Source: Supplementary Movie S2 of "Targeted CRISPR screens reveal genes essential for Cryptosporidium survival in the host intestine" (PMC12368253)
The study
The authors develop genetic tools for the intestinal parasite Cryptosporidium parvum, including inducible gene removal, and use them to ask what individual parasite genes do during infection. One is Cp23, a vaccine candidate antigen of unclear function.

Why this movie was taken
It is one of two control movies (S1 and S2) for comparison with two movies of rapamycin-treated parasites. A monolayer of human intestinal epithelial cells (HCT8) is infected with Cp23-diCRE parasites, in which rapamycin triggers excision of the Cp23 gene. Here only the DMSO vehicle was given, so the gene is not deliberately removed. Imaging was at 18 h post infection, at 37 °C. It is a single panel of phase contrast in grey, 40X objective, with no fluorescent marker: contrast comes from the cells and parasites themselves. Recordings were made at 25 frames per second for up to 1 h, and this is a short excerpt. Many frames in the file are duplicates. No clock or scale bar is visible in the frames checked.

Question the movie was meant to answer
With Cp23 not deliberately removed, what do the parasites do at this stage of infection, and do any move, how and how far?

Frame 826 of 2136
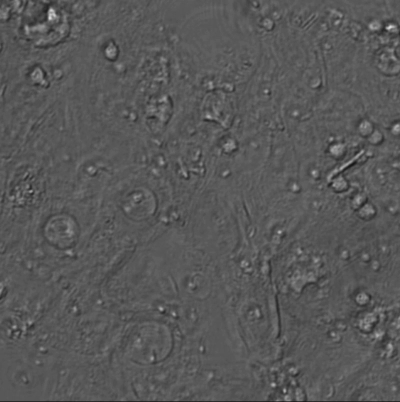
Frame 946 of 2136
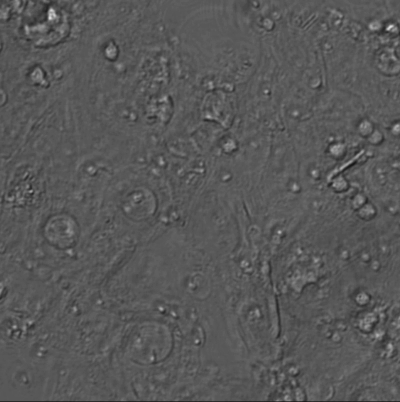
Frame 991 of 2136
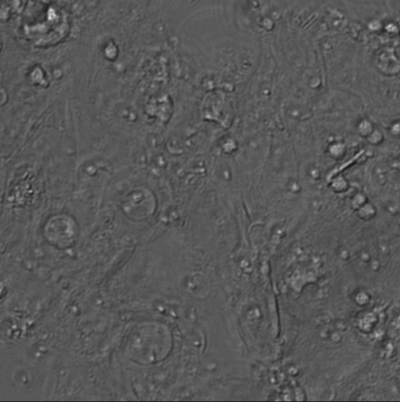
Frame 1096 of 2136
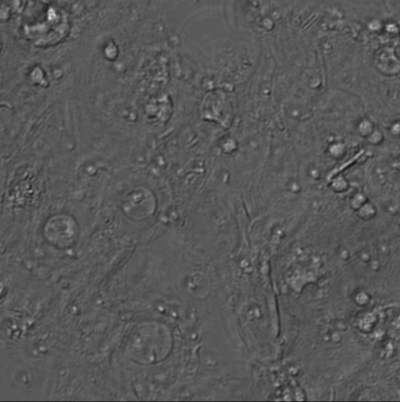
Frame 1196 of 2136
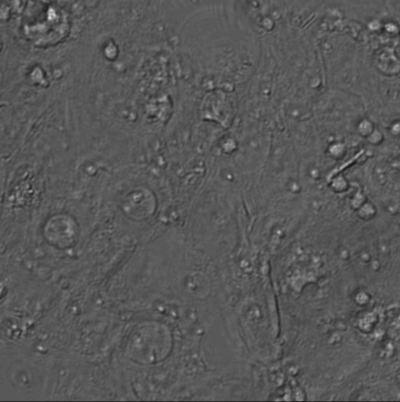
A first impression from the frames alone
The large lumpy body, treated in the notes as unchanged, remodels its lower end after merozoites begin leaving the meront nearby. Seen: through frame 733 the lower end keeps much the same outline. A curved slender body is sharp between the meront and this structure at 794. At 826 a new pointed outline hangs below the lower end, and a rod-like extension lies across its lower left at 916. A dark slit persists from about 1096, and a rounded lower lobe stays to the end. Nearby enclosed bodies do not change in this way, which argues against a general focus shift. Inference: an uncounted merozoite may have reached the structure and stayed on or under it, or the structure is a host vacuole or parasite stage changing by itself. A lasting change at a possible contact site is the closest this movie comes to a post-arrival event, and it corrects the summary's claim of an unchanged neighbour.

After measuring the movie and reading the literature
Newly released parasite glides over and parks nearby
In one event in one control film, a slender body that is probably a newly released Cryptosporidium parasite glides to a lumpy object, stops at its edge and turns, so the object's apparent 'remodelling' is probably mostly the parasite itself, with no proof that it stayed to the end or entered a cell.

Limits first. This is one event in one movie. Only every fourth file frame was available, there is one focal plane and no marker, so identity across an overlap with a bead, focus against shape, and entry could not be tested.

When a Cryptosporidium meront opens, its merozoites must glide to another host cell. The first reader saw a lumpy body near the opened meront change its lower end and suspected that a merozoite had come to it. The change is real, but its early part is the visitor itself.

Drift is at most 0.35 px. A slender body peels off the meront at 741-773, is lost beside a bead at 777-809, appears as a fine oblique line at 821-829 and meets the lower-left edge at 829-841. It stops, shortens to a bright spot, lies crosswise at 913-933, and at 941-985 becomes a small fringed ring. The 'pointed outline' at 826 and 'rod-like extension' at 916 are two of these poses. A slit and rod, then a lobe, follow.

Allowing for shift and blur, the site matches its earlier self at 0.97-0.98 before arrival, 0.905 just after and 0.83-0.86 later; neighbours stay above 0.96. Against this, about 7% of contrast-matched patches changed as much, and the upper half of the body itself slipped from 0.99 to about 0.96, so focus probably colours the later part. Of two gliders followed near the body, one stopped and one passed at 1097-1133.

I conclude that a merozoite arrived (about 0.87); that it stayed to the end is only slightly favoured (about 0.55). Entry is unshown: the ring forms within seconds, whereas live sporozoites take about five minutes before rounding up. An end-on or defocused merozoite is simpler. Whether the lumpy body is host or parasite cannot be told.

Elsewhere, a lasting edge change after arrival was seen in 0 of 3 movies. In control S1 at least two bodies came to rest as short rods; none did in the sampled crops of rapamycin movies S3 and S4. These were viewed, not tracked, so no treatment effect is claimed.

Fig. 4k of the source paper uses this field, and its coloured tracks come within about 10 px of the settling site by 14-18 s, so the glide is apparently already plotted and 'uncounted' is probably wrong. The stop and lasting change are not described in passages read; the image of Supplementary Fig. 6 was not opened. Gliding then attachment is known for sporozoites. What remains new is one unlabelled merozoite stopping and pivoting on film, an ordinary example. Marked membranes and z-stacks over ten minutes would show whether it enters.

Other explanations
1. Focus or tilt change of the body: likely contributes after about 985. It does not explain the travelling line at 821-845 or the site-limited fall at 850-870 (0.905, upper half 0.990). As sole cause, about 0.07.
2. The body (host vacuole or parasite stage) changes by itself: does not explain the incoming body or the timing. Alone, about 0.05.
3. Merozoite arrives, then leaves or moves under the body, and the later slit and rod are separate or a focus effect: not excluded. About 0.35.
4. Drift, compression or repeated frames: drift at most 0.35 px and the sequence spans many distinct frames. About 0.02.
5. Rounding up after completed invasion: improbable. The ring appears about 100-115 file frames after contact (about 2 s at an assumed 60 fps, about 4.6 s at 25), whereas live sporozoite invasion took about 5 min before rounding (PMC13419397). The file's true time scale is not known.

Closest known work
Nearest opened paper: PMC13419397 (preprint, passages read). Live sporozoites glide, attach stably, are internalised and round up after about 5 min; 27 events, fluorescent markers and z-stacks; it cites earlier live imaging of the same sequence. Same: glide then stop at one place. Differs: here one unlabelled merozoite, tens of seconds, no entry shown. What is left as new is only the stop and pivot of one merozoite on film.
PMC12368253 (source, opened): same movie, glide plotted, outcome at the site not described.
PMC9015140 (opened): C. parvum followed through egress and reinvasion, imaging every 30 min, too slow to show arrival.
PMC12782386 (opened): fixed time series of sporozoite invasion; its protein ring is not comparable with an optical ring.
PMC3323635, PMC6148197 (abstracts only): Babesia merozoite gliding and invasion by time-lapse.

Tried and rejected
- Wide correlation region at the lower end: contaminated by the moving bead, replaced by a tighter region with shift/blur fitting.
- First kymographs mainly showed the bead.
- Ring as a rounded parasite or new vacuole: too soon after contact, and fringed.
- Persistent-change maps across four movies: dominated by focus and slow host changes, not used as a count.
- First S1 sheet badly scaled, redone.

